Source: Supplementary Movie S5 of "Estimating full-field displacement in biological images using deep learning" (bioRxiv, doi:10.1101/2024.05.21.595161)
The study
The authors built a neural network, DEFORM-Net, that estimates how every point in a microscopy image has moved between two frames. It is trained on real images deformed by simulated displacements, and tested on videos of mouse heart muscle cells and of larval epithelial cells (LECs) in Drosophila pupae.

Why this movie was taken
It is the vector display of a test video never used in training; Movie S4 shows local strain from the same video. It is a confocal video of LECs in a pupa (genotype sqh[Ax3]; sqh::GFP; sqh::GFP). Grey is Sqh::GFP, the Myosin II regulatory light chain; brighter means more labelled myosin locally. The methods describe one cell as visible in the field; parts of others appear to be at the edges. Red marks are an overlay of the estimated displacement, starting on a regular grid; their length scale is not stated. Single panel, one frame per second, printed clock 0 to 253 s. Scale bar 10 µm.

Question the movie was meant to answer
Where, when and in which direction does the labelled material move, and how does this relate to local myosin brightness?

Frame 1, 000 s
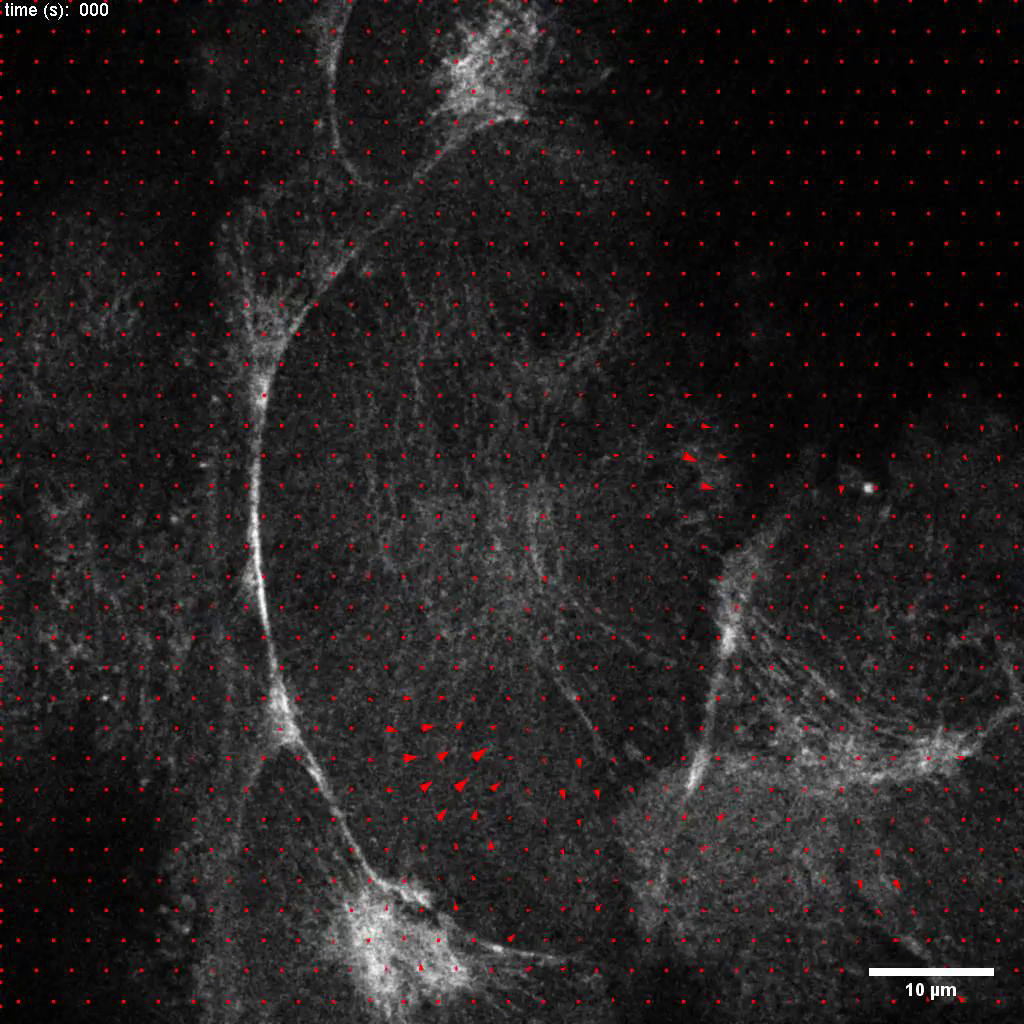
Larval epithelial cells are large, flat cells covering the pupal abdomen. From other work, they migrate, then constrict and die as histoblasts replace them. Their force comes from Myosin II pulling on actin, both along cell borders and in a thin network beneath the apical surface. In constricting cells, this network typically contracts in pulses: myosin gathers, draws the surface inward, then disperses. Because sqh::GFP replaces the missing native light chain, brightness reports where myosin is concentrated, but not directly how much force it produces. The film asks whether movement of this material follows local myosin brightness.

At the start, the central cell holds its strongest myosin in a narrow, curved cable along one border, which splays into brighter wedges where it meets neighbouring borders, probably multicellular junctions. Its medial network is faint, with a few thin filaments and no dense contractile focus. Dense meshworks and bundles stand out instead near the cell's two ends and in an adjoining cell.

Most of the network is estimated to be nearly still. One small patch, inside the end bordering a dense meshwork, is directed obliquely into the cell, yet it is no brighter than its surroundings. This could be early local flow, a pull from elsewhere, or estimation error in dim, noisy texture.

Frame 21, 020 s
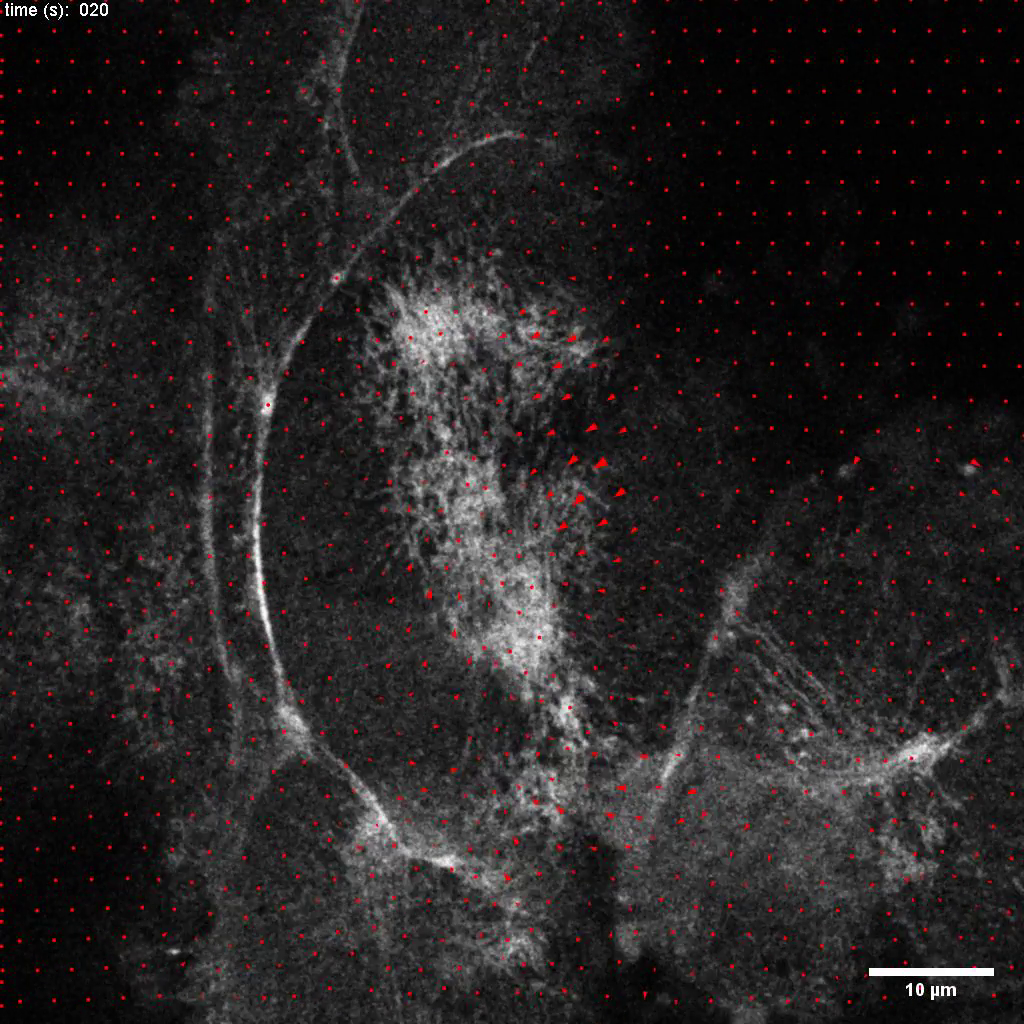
The central cell has started a strong medial myosin pulse. Separate foci appeared from about 7 to 10 s, two toward one end and one deeper in the cell, then brightened and joined by 17 s into a filamentous band along most of its length. Because signal rose at several sites and then filled the gaps, myosin was probably assembling locally, perhaps under Rho and Rho-kinase, rather than one mass spreading. The nearby cable stayed sharp, so a focus change is unlikely to explain it.

Meanwhile, the dense meshworks beyond the cell's ends dispersed, and a brief patch just inside one end faded after about 10 s. That end's border moved inward by a few micrometres, while the curved cable barely shifted, so the contraction is uneven.

The largest displacements now lie along one dim flank and appear directed toward the band, while its brightest parts are estimated as nearly still. This fits material converging on a contractile centre, although sparse texture makes flank estimates less certain.

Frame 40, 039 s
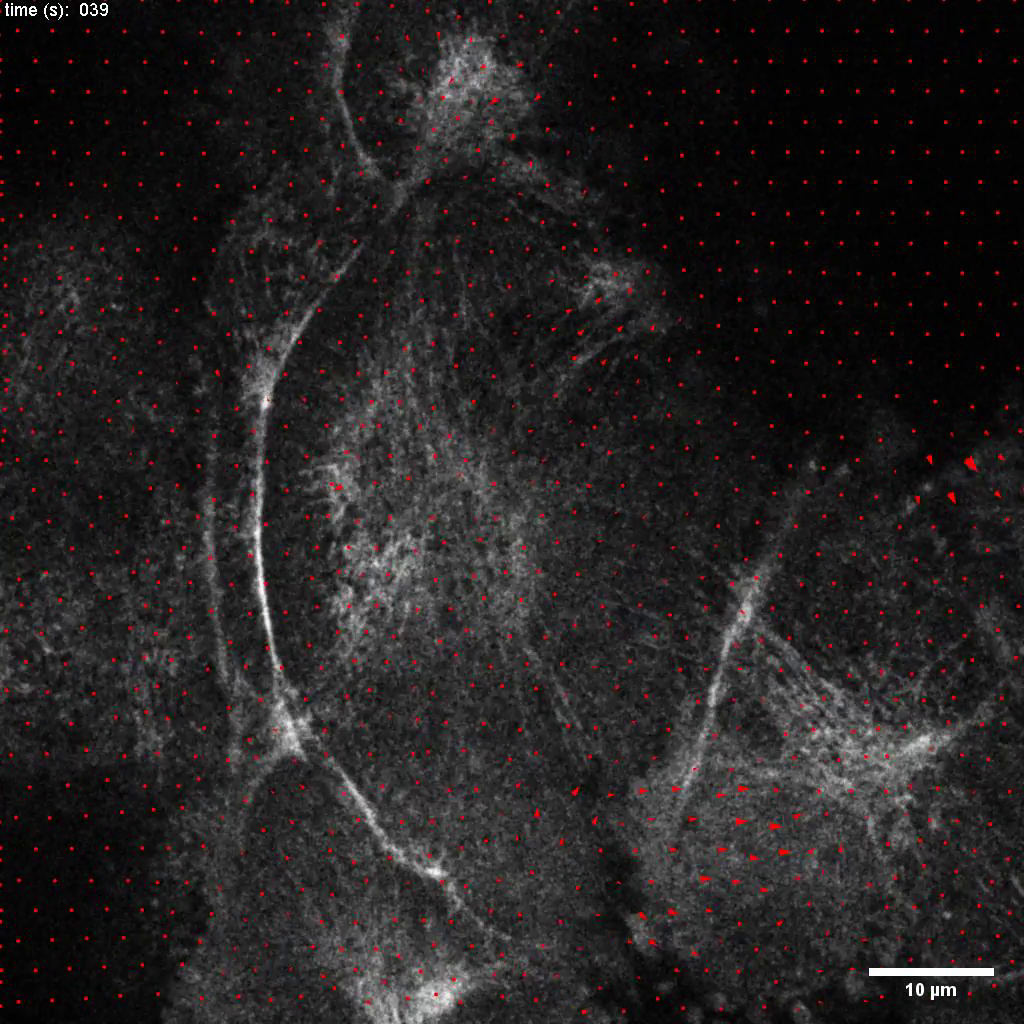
The central cell has finished the condensing phase of its medial pulse and is now relaxing. Until about 26 s, when bright network area peaked, the band shortened and compacted as its lagging end and flanks moved inward, so network flow carried myosin already assembled there toward the middle. A central focus then stood out briefly at 33 to 36 s, and by 39 s most of the medial signal had dispersed into faint, fine filaments. Compression of the network ended with the fading, and the authors' strain display of the same video shows the side away from the cable stretching by 33 s. Relaxation therefore probably combines recoil with myosin disassembly, perhaps through light-chain dephosphorylation.

The border shared with the adjoining cell had been drawn inward by 1 to 2 µm and moved back out by about 2 µm between 30 and 40 s, consistent with released tension. The burst of large displacements there at 33 s is weaker evidence, because cells on the opposite side of the tissue jerked sideways with it, so the pupa itself probably moved. Neighbours beyond both ends built their own meshworks as the central pulse declined, and the adjoining cell's bundles thickened. The curved cable persisted, so junctional myosin turns over separately from the medial pool.

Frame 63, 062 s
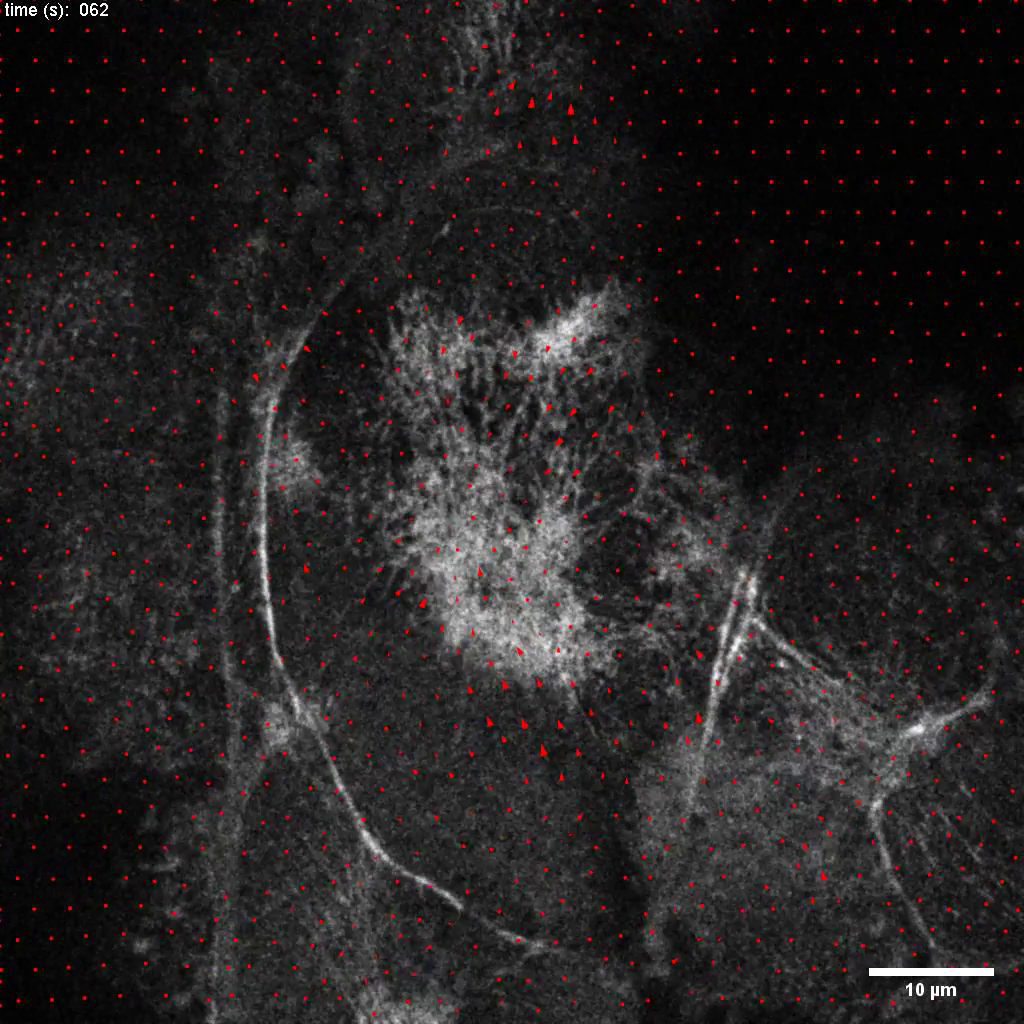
The central cell has fired a second medial pulse, some 40 s after the first began. A patch facing the cable sharpened until 43 s, and the medial network was dimmest near 50 s. Meanwhile a focus inside one end, already visible at 39 s, brightened and widened, trailing filaments into the cell. A separate, deeper focus rose from about 54 s, and by 62 s filaments and meshwork linked them, with smaller patches near both side borders. Such separate starts again favour local assembly, probably through renewed Rho activity.

The border at the first end did not yield: it faded and shifted slightly outward from about 57 s, while a thin separate line appeared just inside it. The neighbour beyond that end was starting its own meshwork by 60 to 62 s, with displacement around the border pointing toward it, so the two cells now contract together and may be pulling against each other. Within the central cell, displacement is strongest in dim cytoplasm beside the deeper focus and points toward it, while its bright core barely moves, as expected for a point on which passive surroundings converge. The border with the adjoining cell brightened and now shows two strands, perhaps one cortex per cell.

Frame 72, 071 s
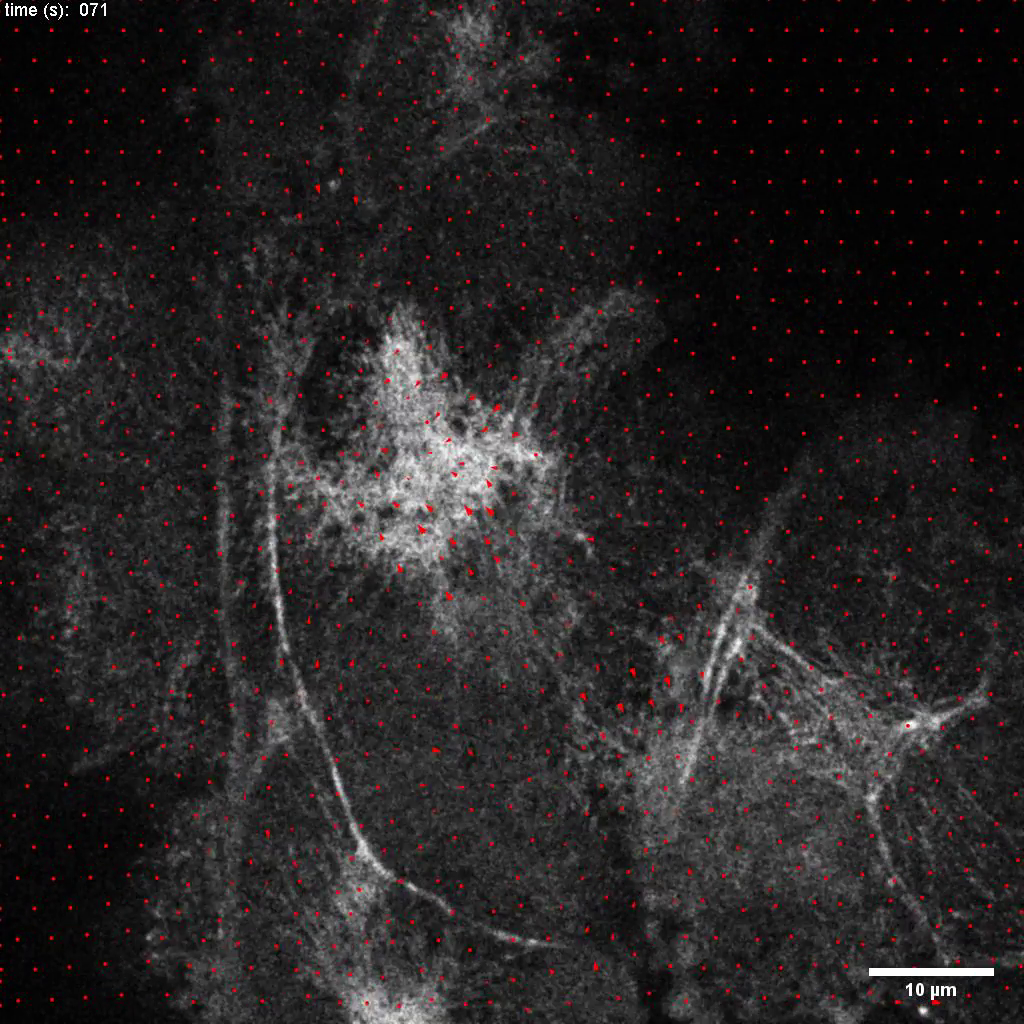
The central cell's second pulse has peaked and is condensing, but off-centre. Until about 66 s the meshwork between the two foci filled in, joining the small patch beside the curved cable. The deeper focus then dimmed while its lagging edge drew back roughly 5 µm by 71 s, and the bright streak at the cell's end faded almost in place. What remains is a compact network anchored toward the cable. Flow and local disassembly, probably through light-chain dephosphorylation, therefore both reshape the pulse.

Displacement has shifted too: earlier it was strongest in dim cytoplasm, but from about 68 s it is strong along the trailing side of the bright network itself, apparently directed inward, so bright myosin can move as well as pull. The cable segment facing the focus has bowed inward by about 1 µm and its end-ward stretch has blurred, suggesting the network is mechanically coupled to it. The patches facing the adjoining cell have dispersed from their original site, leaving weaker material closer to that border, while the neighbour beyond the cable's far end brightens.

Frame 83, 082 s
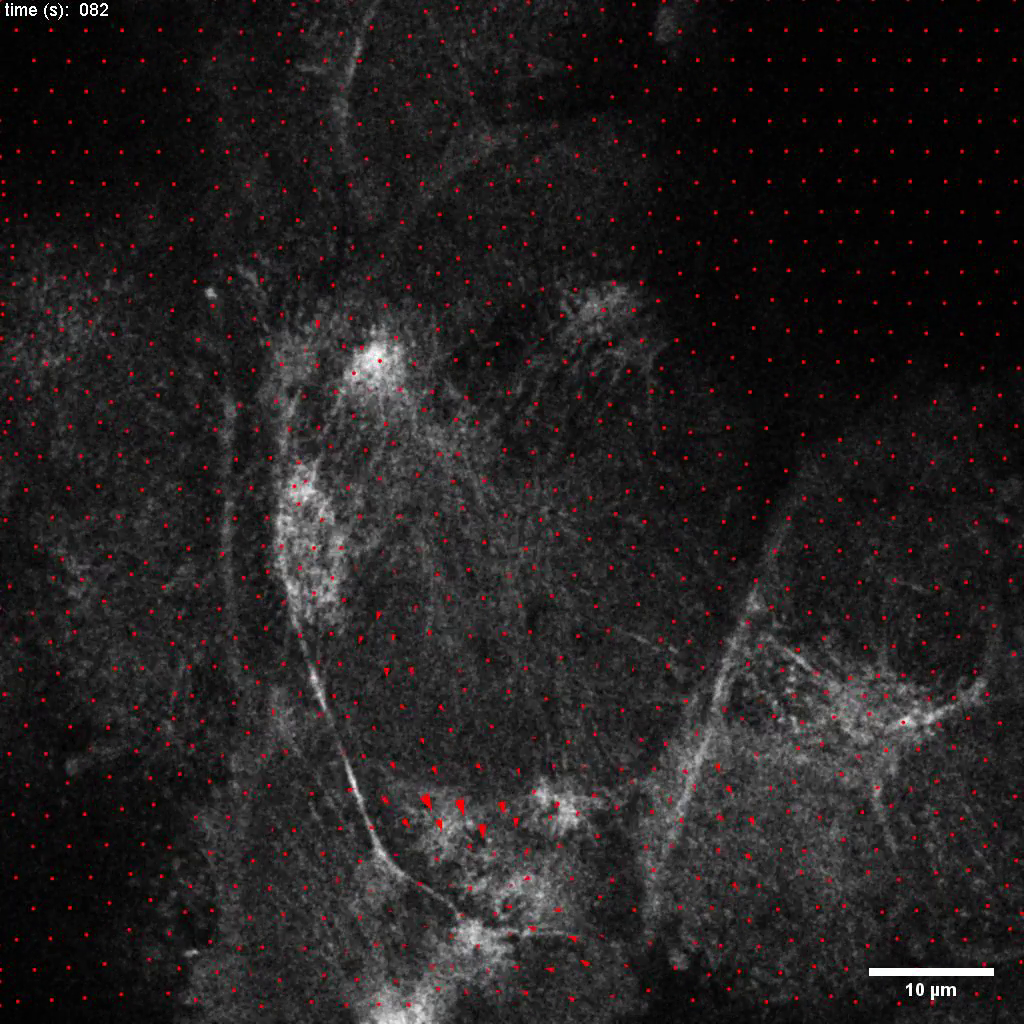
The central cell is assembling small foci near its opposite end as the second pulse breaks up. Until about 76 s its network kept condensing, then split into a patch at the first end and another against the curved cable. The bridge between them faded almost in place by 82 s, suggesting local disassembly. The cable bowed inward another 1 to 2 µm, strengthening the case for mechanical coupling.

The weak material near the adjoining cell was an early focus of the new assembly: from about 73 s it brightened and drifted roughly 4 µm away from that border. Two more foci arose near the far end by 80 to 82 s, while a faint patch returned at the first end, away from the cable, where the second pulse had begun. Separate sites again suggest distributed Rho activation, perhaps aided by flow. Overlap with the declining pulse argues against strictly synchronous activation across the cell.

Displacement now peaks beside and within the modest far-end foci, having begun in dim cytoplasm there, while the brighter residual patches barely move. Motion thus tracks active condensation better than brightness. The adjoining cell's bundles are loosening.

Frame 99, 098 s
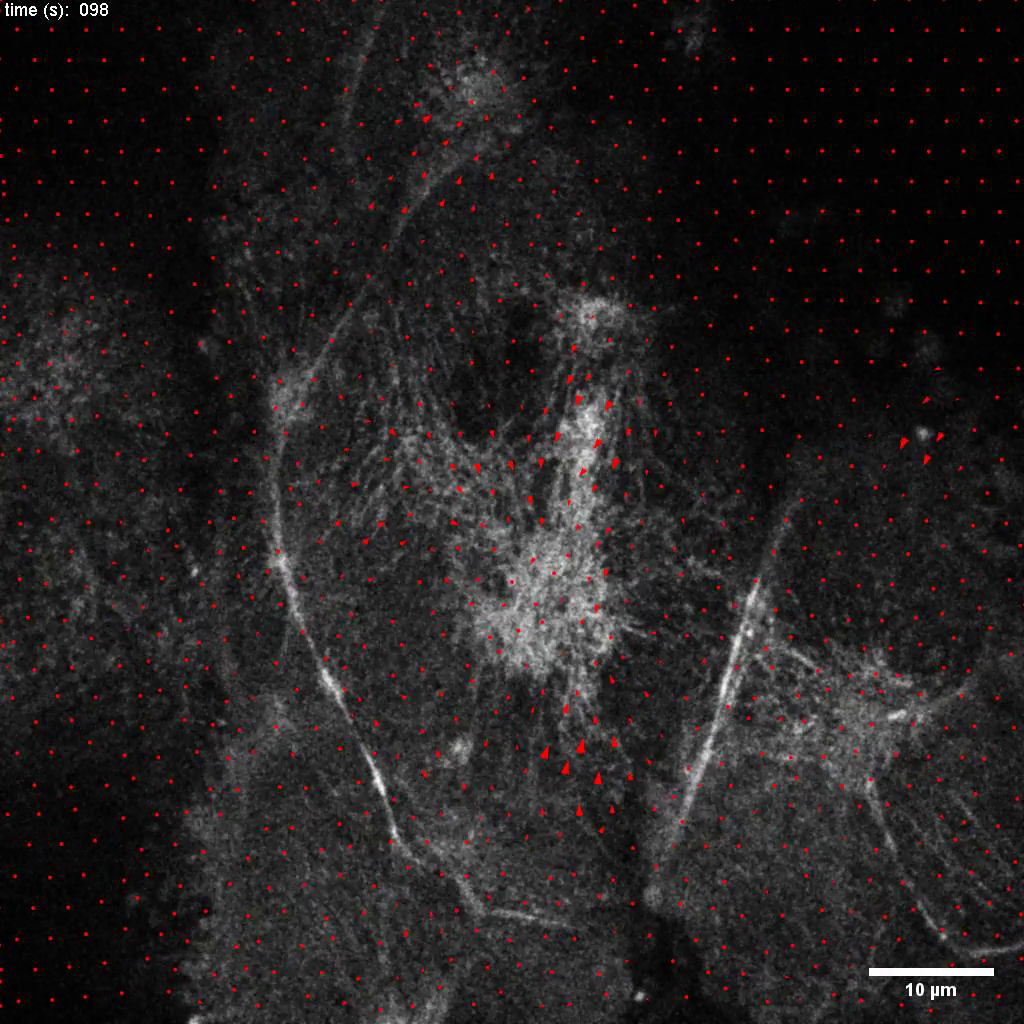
The central cell has launched a third medial pulse. It grew from the patch at the first end, away from the cable. From about 85 s filaments extended from this patch, and by 93 s dense meshwork reached some 20 µm into the cell. With displacement mostly crosswise to that advance, myosin was probably recruited in sequence, as in a spreading wave of Rho activation, rather than carried there.

Flow followed: displacement was strongest around 92 to 95 s in the dimmer network on the cable side, then on the far-end side, pointing toward the bright core, which barely moved. A separate burst of sideways vectors at 88 s is not part of this flow, because the whole tissue jerked between 86 and 90 s, probably as the pupa moved. By 98 s the meshwork had compacted into an aster-like focus with a narrow bridge to its origin.

The far-end foci merged and condensed into the corner beside the cable by 90 s, then faded as the older patches dispersed. The border with the adjoining cell sharpened and brightened, while a neighbour beyond the first end began assembling myosin.

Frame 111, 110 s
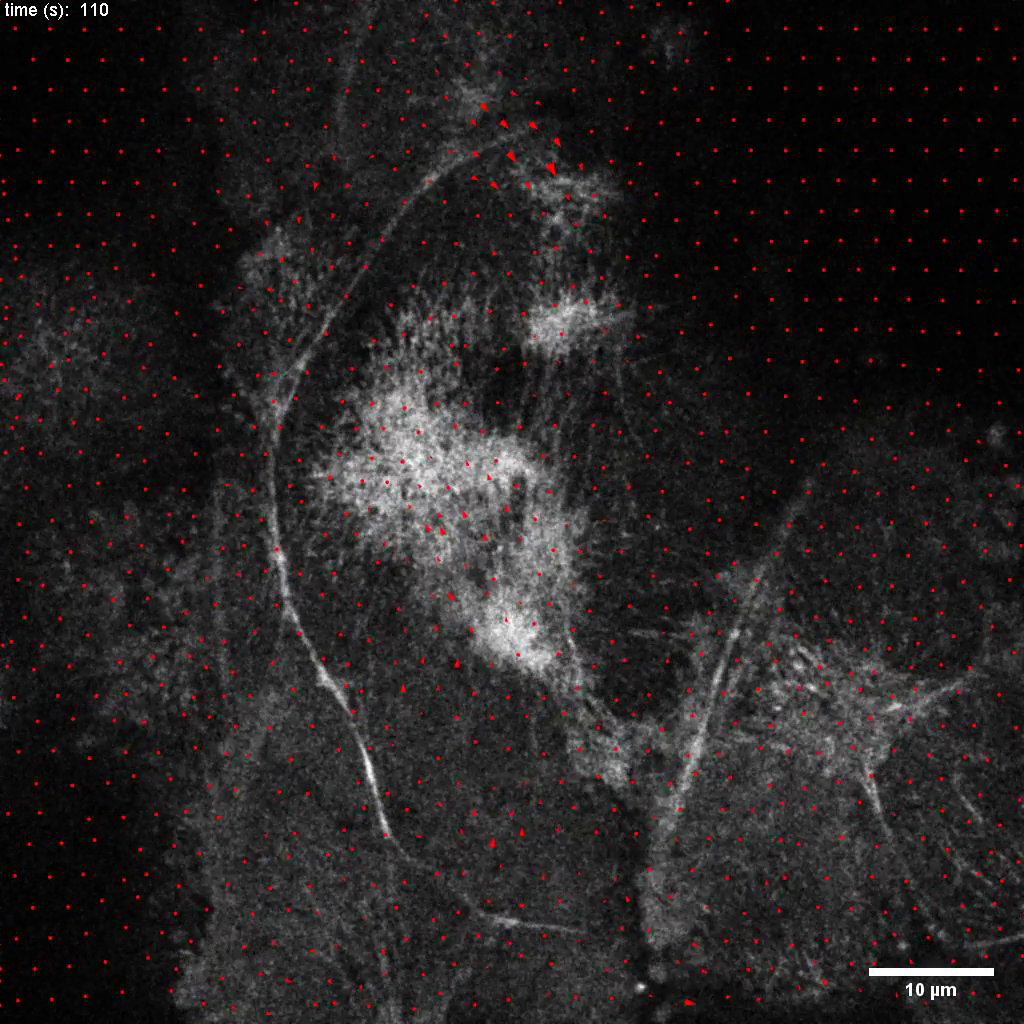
The central cell's third pulse is near its peak. From about 100 to 106 s, the dim cable-side meshwork brightened and joined the aster as one broad mass, with little estimated displacement in its body. Myosin was therefore probably recruited there, perhaps by spreading Rho activity.

Transport acted elsewhere. The bridge to the first end thinned, and its upper part drew several micrometres into the mass as the strongest displacements, along that bright trailing edge, pointed toward the cable side. The origin patch stayed behind and brightened, so the link weakened or disassembled.

A tail grew toward the far-end corner beside the adjoining cell while nearby displacement pointed inward, again favouring assembly over transport.

By 110 s the bright mass is almost still, perhaps because tension is balanced across it. A new patch near the first end, where motion now concentrates, appears as the neighbour's focus fades. The border with the adjoining cell has dimmed.

